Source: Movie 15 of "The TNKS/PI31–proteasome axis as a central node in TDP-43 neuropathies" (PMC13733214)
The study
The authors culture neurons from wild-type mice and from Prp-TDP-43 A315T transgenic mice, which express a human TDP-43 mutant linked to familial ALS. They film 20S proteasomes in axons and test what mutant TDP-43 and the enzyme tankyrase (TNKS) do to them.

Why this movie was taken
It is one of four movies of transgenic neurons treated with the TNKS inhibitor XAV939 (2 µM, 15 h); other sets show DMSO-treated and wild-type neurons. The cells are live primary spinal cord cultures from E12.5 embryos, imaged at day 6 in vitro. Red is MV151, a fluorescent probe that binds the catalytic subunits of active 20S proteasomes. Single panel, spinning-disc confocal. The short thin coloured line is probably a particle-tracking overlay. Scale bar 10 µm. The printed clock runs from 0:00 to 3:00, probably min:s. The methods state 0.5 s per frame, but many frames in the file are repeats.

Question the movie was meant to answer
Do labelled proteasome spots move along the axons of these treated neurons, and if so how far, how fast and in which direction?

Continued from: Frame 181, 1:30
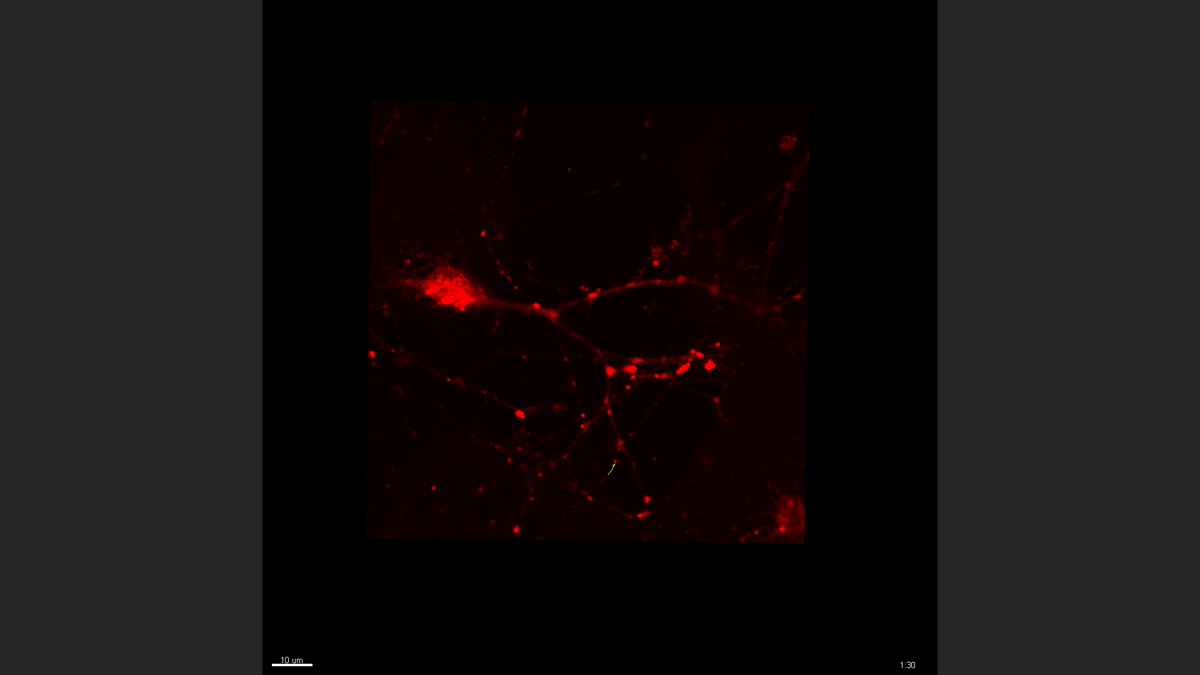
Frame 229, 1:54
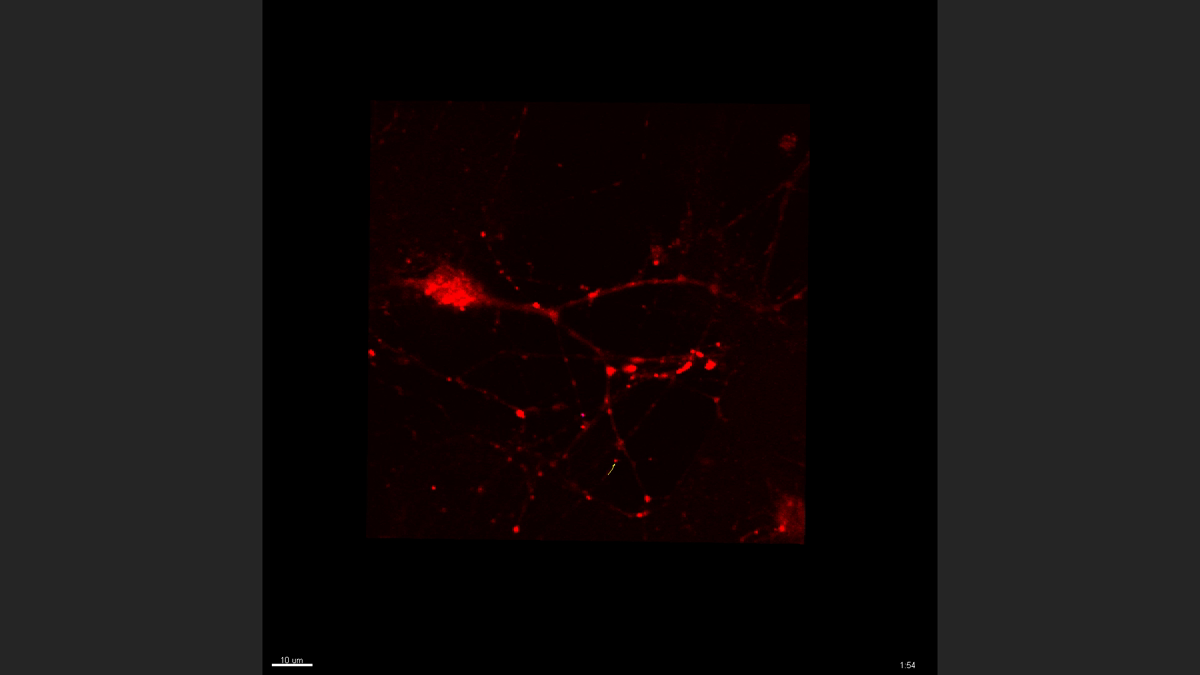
Several proteasome puncta advance over these 24 s, although none runs in the labelled neuron's branches. In the long beaded neurite below the soma, the slow MV151 punctum covers about 4 µm toward the field edge, near 0.2 µm/s and always the same way. It has moved without a sustained reversal since the start, so slow, repeatedly interrupted motor transport fits better than diffusion. In the faint neurite above the soma, another punctum gains about 5 µm more by 1:38 before fading.

Above the upper branch, an isolated punctum that had been stationary all along leaves its place at about 1:41, moves some 2–2.5 µm by 1:47, then stops again. A sudden start after a long rest resembles a motor engaging, although no neurite is clearly visible beneath it. A very faint punctum may also be moving outward in a thin neurite beyond the upper branch.

The tracked punctum remains where its last hop ended, about 59 s ago, which favours tethering or a stalled motor. The upper-branch swelling releases nothing visible, and the large clusters keep their arrangement. Whether XAV939 lengthens or shortens such pauses needs the DMSO movies.

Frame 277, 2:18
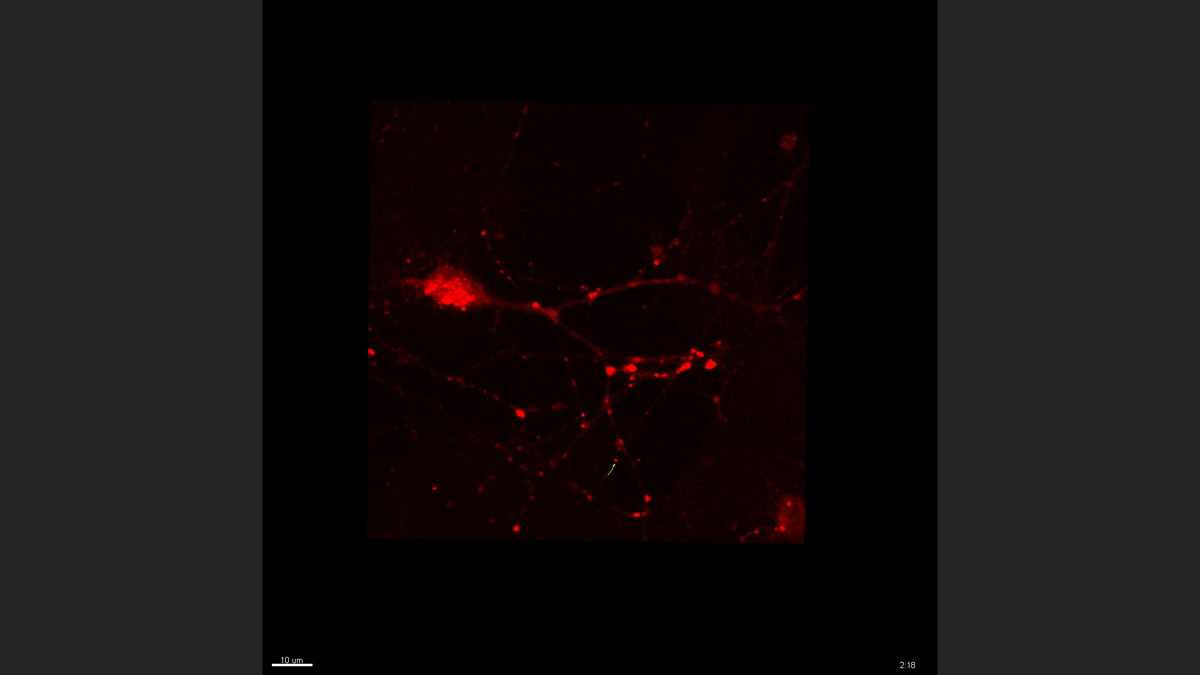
A proteasome punctum makes one of the longest clear runs of the recording so far. In a thin neurite beyond the upper branch, it travels about 15 µm toward a neurite junction at the far side of the field by 2:18, averaging about 0.65 µm/s with no reversal. Such sustained one-way travel is best explained by a motor on microtubules; with no traced soma, kinesin and dynein remain equally possible.

In the beaded thin neurite between the bead at the bend and the thick process, the last MV151 punctum of the row, stationary for two minutes, leaves at about 2:00. It moves roughly 4–5 µm toward the thick process by 2:12, then is lost beside a swelling there. Its neighbours do not move, so this is release of one particle rather than sliding of the whole neurite. The slow punctum in the long beaded neurite below the soma gains another 3–4 µm and has nearly reached the field edge. A punctum in line with the tracked one also starts a faster bout toward it after about 2:12.

The tracked punctum has now rested for about 83 s, the large clusters keep their order and spacing, and the upper-branch swelling stays put with no punctum clearly leaving it.

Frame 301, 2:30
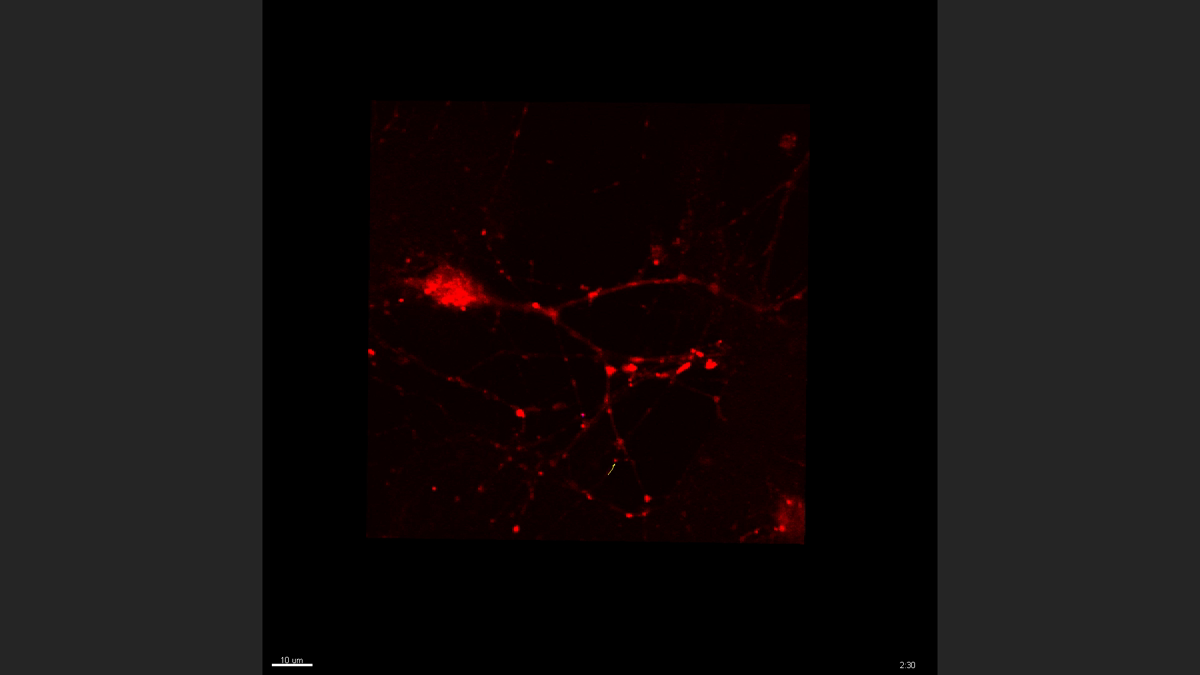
A proteasome punctum makes the clearest outward-going run beside the labelled soma. On the side facing away from the fork, a small MV151 punctum separates from the soma's edge at about 2:22 and moves outward about 6 µm between 2:24 and 2:30, averaging 1 µm/s without reversing. If it belongs to this cell, this is anterograde traffic, probably kinesin-driven if it lies in an axon. However, no process is clearly visible beneath it, so it could ride in a neurite that passes the soma.

In the thin neurite beyond the upper branch, the long-distance runner gains a further 7 µm and reaches the junction by about 2:27, where it is no longer separate. The slow punctum in the long beaded neurite below the soma leaves the field at about 2:21, after some 21 µm at 0.15 µm/s overall.

In the lowest looped neurite, a larger punctum creeps about 2 µm away from a neighbouring stationary bead, faster than before. Its steady 0.15 µm/s points to slow active transport, although movement of the local membrane could also carry it. A small punctum approaches the tracked one by another 3 µm.

The tracked punctum has rested for about 95 s and the large clusters stay anchored, so mobile and parked proteasomes coexist.

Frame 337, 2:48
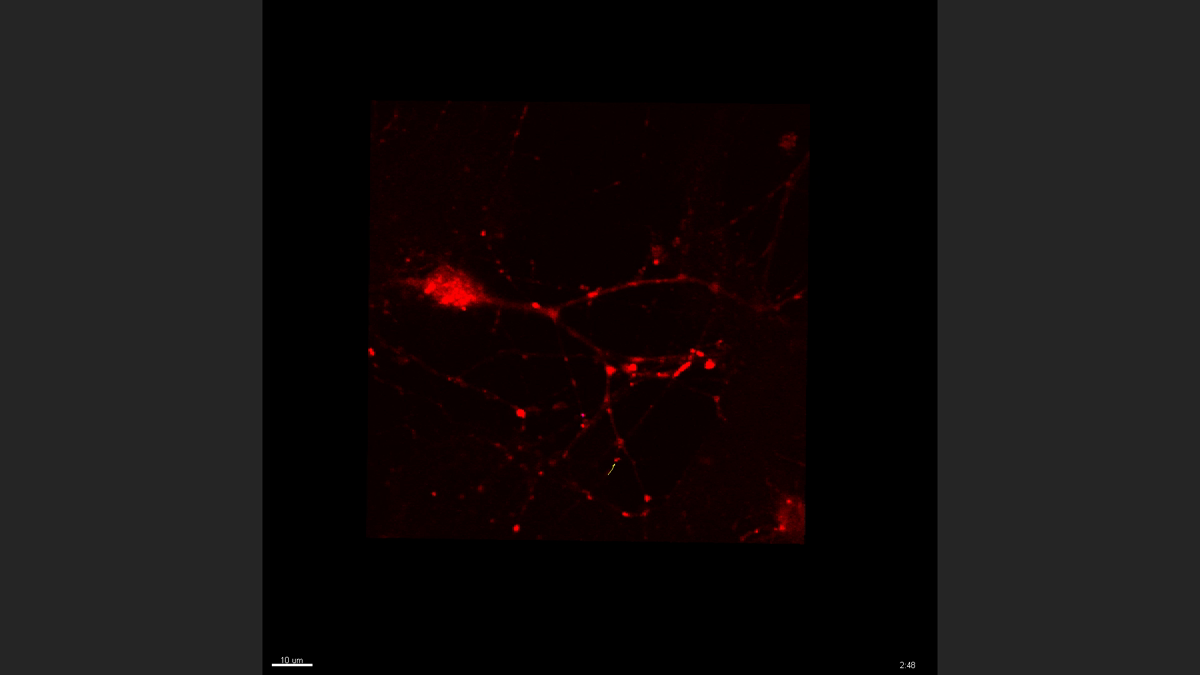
The outward proteasome runner beside the labelled soma keeps going and leaves the imaged field at about 2:37. It covers about 7 µm more at 1 µm/s, so the whole visible run is about 13–15 µm in 15 s with almost constant speed and no pause. That uninterrupted pace fits a motor that stays engaged, in contrast to the stop-and-go travel on the upper branch; it is probably anterograde if the punctum came from this soma.

Above the upper branch, the isolated MV151 punctum that had started and stopped earlier now moves about 3 µm in the same direction, near 0.2 µm/s. In the thin neurite above the soma, a faint punctum travels inward from the field edge by about 4 µm after 2:37. This is opposite to the run that left along that neurite by 0:53, so the neurite probably carries traffic in both directions. In the lowest looped neurite, the creeping punctum gains only about 1 µm and has nearly stopped.

A small punctum reaches the tracked one and partly overlaps it by 2:48. The tracked punctum itself shows no renewed run, about 113 s after its last hop. The large clusters keep their order.

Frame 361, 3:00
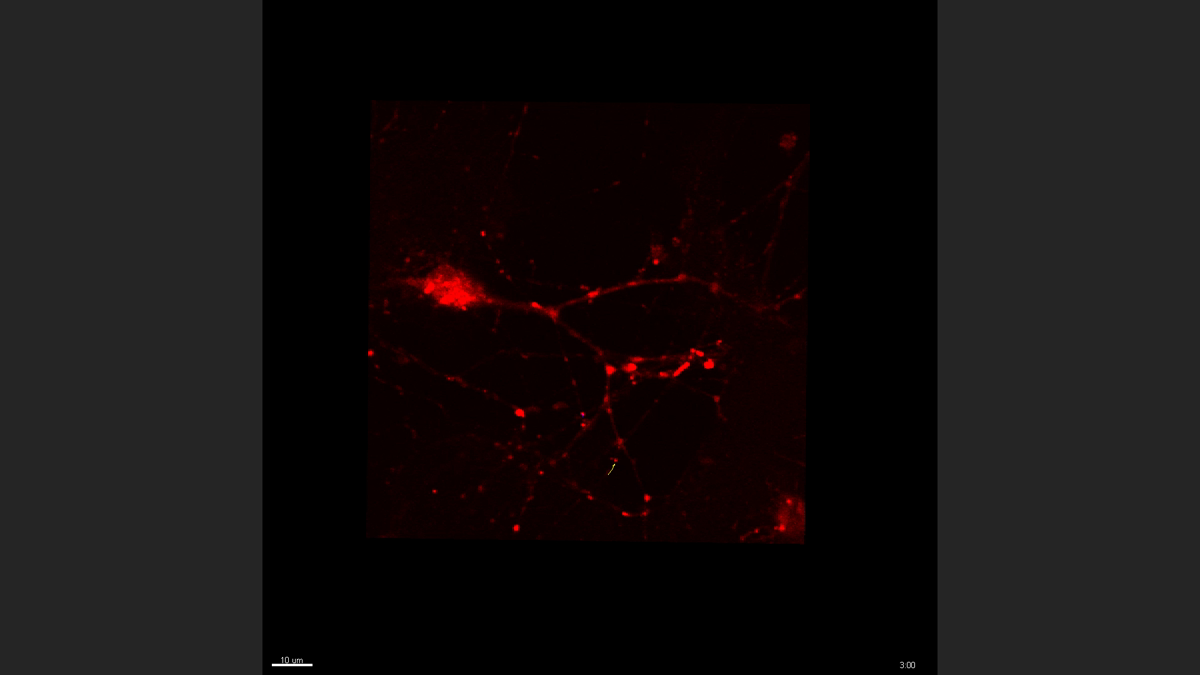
The labelled proteasomes are still moving as the recording ends. At the far side of the field, an MV151 punctum runs about 16 µm along a thin neurite between 2:54 and 2:59, at roughly 3 µm/s, the fastest movement seen. In other neurons this lies within fast axonal transport (50–400 mm/day; PMC7531239), so the label may be riding on a fast membrane cargo rather than moving as a free proteasome; its identity is a guess. The small punctum that had reached the tracked one overlaps it at 2:54 and is seen on its other side by 3:00, so it probably passed and was not captured there. The tracked punctum, after a 3 µm run and a 1 µm hop, has rested for about 125 s, which fits tethering or a stalled motor. The looped-neurite punctum has stopped, and the large clusters keep their order and spacing.

Across three minutes, at least ten proteasome puncta in this XAV939-treated mutant culture made directed moves of about 3–25 µm, from about 0.15 to 3 µm/s and often interrupted by pauses. The upper-branch run was toward the labelled soma, and another went outward beside it. Transport is therefore possible here, but whether tankyrase inhibition increased or restored it requires the DMSO-treated and wild-type neurons.

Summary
These mutant TDP-43 spinal cord neurons hold most labelled proteasomes in place, from soma to fine neurites, yet at least ten small puncta make directed moves over three minutes. The large clusters on the lower branch and the bead at the thin neurite's bend stay anchored or trapped throughout. The tracked punctum waits until about 0:24, covers about 3 µm by 0:29, hops 1 µm more at 0:54, then rests for about 125 s. The punctum in the thin neurite above the labelled soma jiggles until 0:27, then travels about 12 µm and leaves view by 0:53. On the upper branch, a punctum runs about 23 µm toward the soma between 0:22 and 1:08, with pauses, and fades beside a swelling; it probably came from beyond the far swelling. In the long beaded neurite below the soma, another creeps 21 µm in 2:20. A 20 µm run beyond the upper branch (1:59 to 2:27) and an outward run of about 13–15 µm beside the soma (2:22 to 2:37) follow. There is no silent period, only shifts between slow and fast traffic in different neurites. Pauses and restarts suggest motors that engage and release microtubules, with much of the cargo tethered. No motor or microtubule is labelled here.

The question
Yes for movement along neurites, only partly for axons and direction. The clearest evidence is the upper-branch run (0:22 to 1:08), the outward run (2:22 to 2:37), the far neurite run (1:59 to 2:27) and the tracked punctum (0:24 to 0:29). Most runs cover about 3–25 µm. Many proceed at 0.4–1 µm/s, slow carriers average 0.15–0.2 µm/s, and two faint ones reach about 2–3 µm/s (0:12 to 0:26 and 2:54 to 2:59); several are cut short by the field edge. The upper-branch run goes toward the labelled soma and is retrograde if it lies inside that branch, but it hugs the branch's edge and could be in a bundled neurite. The outward run is probably anterograde if it came from this soma. Other polarities are unknown. No marker proves that these neurites are axons, and one movie cannot show what XAV939 did. One of two DMSO-treated transgenic movies checked from the same study shows puncta displaced by up to about 6 µm over three minutes, and a wild-type DMSO movie shows many moving puncta, so motion by itself is not a signature of the drug; fields, magnification and brightness differ too much for a rate comparison.

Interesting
First, speeds span more than tenfold in one culture. The 2–3 µm/s runs match fast axonal transport of membranes elsewhere (PMC7531239), while the slow punctum in the long beaded neurite takes over two minutes for 21 µm. Some label may ride on vesicles and some move as free or intermittently bound proteasomes. I am sure of the speed difference, not of the carriers; co-imaging endosomes, lysosomes and PI31 would help.

Second, the large lower-branch clusters hold their order for three minutes. They could be proteasome depots at varicosities or synapses, or probe trapped in lysosomes. Their stability is clear, their identity unknown. Epoxomicin competition, LAMP1 and synaptic markers, and FRAP of a tagged proteasome subunit would test this.

Third, a larger punctum in the lowest looped neurite separates from its stationary neighbour by about 6 µm, creeping from about 0:55 and fastest between 2:15 and 2:30. This could be slow transport or a sliding varicosity; a membrane marker and brief nocodazole would separate them.

Fourth, a small punctum reaches the parked tracked punctum and appears on its other side by 3:00. If both share one neurite, the parking site is not a roadblock and holds only some cargo. One encounter makes this a guess; more encounters and a microtubule marker would test it.

